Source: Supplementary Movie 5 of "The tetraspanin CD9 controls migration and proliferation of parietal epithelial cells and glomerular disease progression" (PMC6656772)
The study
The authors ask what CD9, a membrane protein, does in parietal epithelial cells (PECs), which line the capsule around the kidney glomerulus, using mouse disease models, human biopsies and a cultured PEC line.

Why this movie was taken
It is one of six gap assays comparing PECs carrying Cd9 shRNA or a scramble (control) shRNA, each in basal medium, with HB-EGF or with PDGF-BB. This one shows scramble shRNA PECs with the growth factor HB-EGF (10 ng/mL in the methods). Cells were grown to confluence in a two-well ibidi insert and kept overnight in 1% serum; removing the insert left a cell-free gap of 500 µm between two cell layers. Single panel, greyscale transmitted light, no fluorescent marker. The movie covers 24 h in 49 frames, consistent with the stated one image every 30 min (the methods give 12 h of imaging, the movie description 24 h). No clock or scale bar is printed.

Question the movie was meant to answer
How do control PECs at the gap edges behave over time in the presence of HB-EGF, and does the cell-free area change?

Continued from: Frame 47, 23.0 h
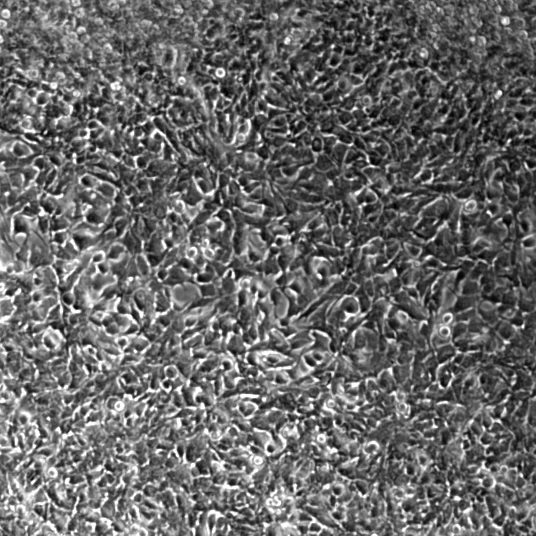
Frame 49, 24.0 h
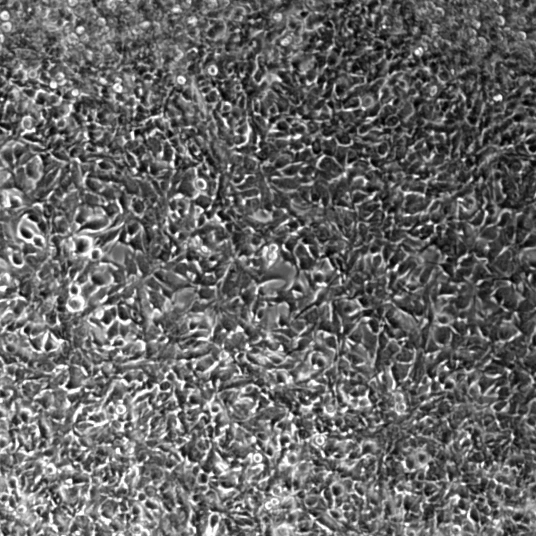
The PECs end the movie as a crowded, mobile layer with no continuous gap, still rearranging and probably still dividing. At one flank, a site of spread cells at 23 h holds a touching round pair by 23.5 h, which is broader and less compact in the final frame, fitting cytokinesis followed by respreading, though no rounded parent was caught. The final frame changes much less than usual, so it probably follows the previous one by less than 30 min. Near the middle, a round cell with a smaller body beside it at 23.5 h, at the edge of a new smooth area, becomes a cluster of small refractile bodies at 24 h, as likely blebbing as division. Two unequal round bodies near the first flank could equally be blebbing. The touching pair of 23 h at the opposite flank becomes one round body, then flat cells, consistent with staggered respreading; the separated pair nearer the middle leaves only small bodies, weakening that division.

The upper sheet's fan narrows and largely disperses, so local traction remains transient. Overall, both margins advanced and closed all but a few per cent of the free area by 8 h, probably mainly through migration. Control cells in basal medium also close their gap, about 1–2 h later, so HB-EGF is not needed for closure and can at most have hastened it here.

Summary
Parietal epithelial cells given a free edge turned from a packed, static border into an advancing one. By 3 h border cells had spread broad lamellae, probably Rac- and Arp2/3-driven, and followers had turned toward the free space; over a quarter of the free area was gone. From about 5 h cells broke away from the lower sheet and the upper border split into fingers, so sheet migration gave way to mixed collective and single-cell migration, with fronts moving about twice as fast as before. About a quarter of the free area was left at 6 h; scattered cells met in the middle by 6.5–7 h, followers filled in behind, and only a few per cent remained at 8 h. That speed points mainly to migration and spreading.

From about 10.5 h little open space was left (roughly 1% of the starting gap or less). Small pockets opened and closed within 30 min, and cells aligned in strands that soon dispersed, probably through weak adhesion and shifting traction. Crowding rose until about 15–17 h, then changed little. Probable divisions, seen as rounding followed by touching pairs, occurred from about 9–10.5 h onward, with well-ordered examples at 10–10.5 h, 16–17 h and after 20.5 h. At 24 h the layer was still mobile and not visibly sealed.

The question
The movie clearly answers the descriptive question. Control PECs in HB-EGF advanced from both edges, and half of the cell-free area was gone by about 4.5 h, about three quarters by 6 h and nearly all by 8 h. The exact residual area is uncertain because very thin lamellae look like bare substrate. The companion movies set limits on cause. Scramble cells in basal medium also scattered and closed the gap, reaching half closure at about 5 h and near-complete cover at 9–10 h from a slightly wider start, so HB-EGF was not required and any gain is modest. Cd9 shRNA cells with HB-EGF reached half closure only at about 7.5 h and still had clear holes at 24 h, which fits a need for CD9. These are single movies with different starting gaps, so neither difference is established here. Migration and proliferation are not separated.

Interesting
First, PECs scattered ahead of their sheets and closed the gap as a network. The basal control scatters too, so added HB-EGF is not the simple cause; falling density at the front or the cells' own EGFR ligands, which carry ERK waves in other epithelial sheets (PMC8548211), may be. In a keratinocyte sheet HB-EGF made motion straighter and more coordinated (PMC13290391), the opposite of scattering. I am confident of the scattering, not its cause. Compare EGFR inhibition in basal medium, with live cadherin and ZO-1 imaging.

Second, pockets kept reopening after closure. Weak adhesion under contractile pull could explain this. Openings up to 13.5 h look as smooth as bare substrate; many later ones have internal texture and are more likely thin or rounding cells. I am moderately sure. Use a membrane label, traction force microscopy and a low dose of a myosin II inhibitor.

Third, round cells in the former gap became more common between about 6 and 12 h and then stayed common, and the basal control shows at least as many late on. Lower crowding there might release PECs into the cycle without added HB-EGF; but some cells stay round for hours without dividing, and sparse cells are easier to follow, so I am unsure. Track FUCCI and histone reporters by local density, with and without HB-EGF, and repeat closure with division blocked.

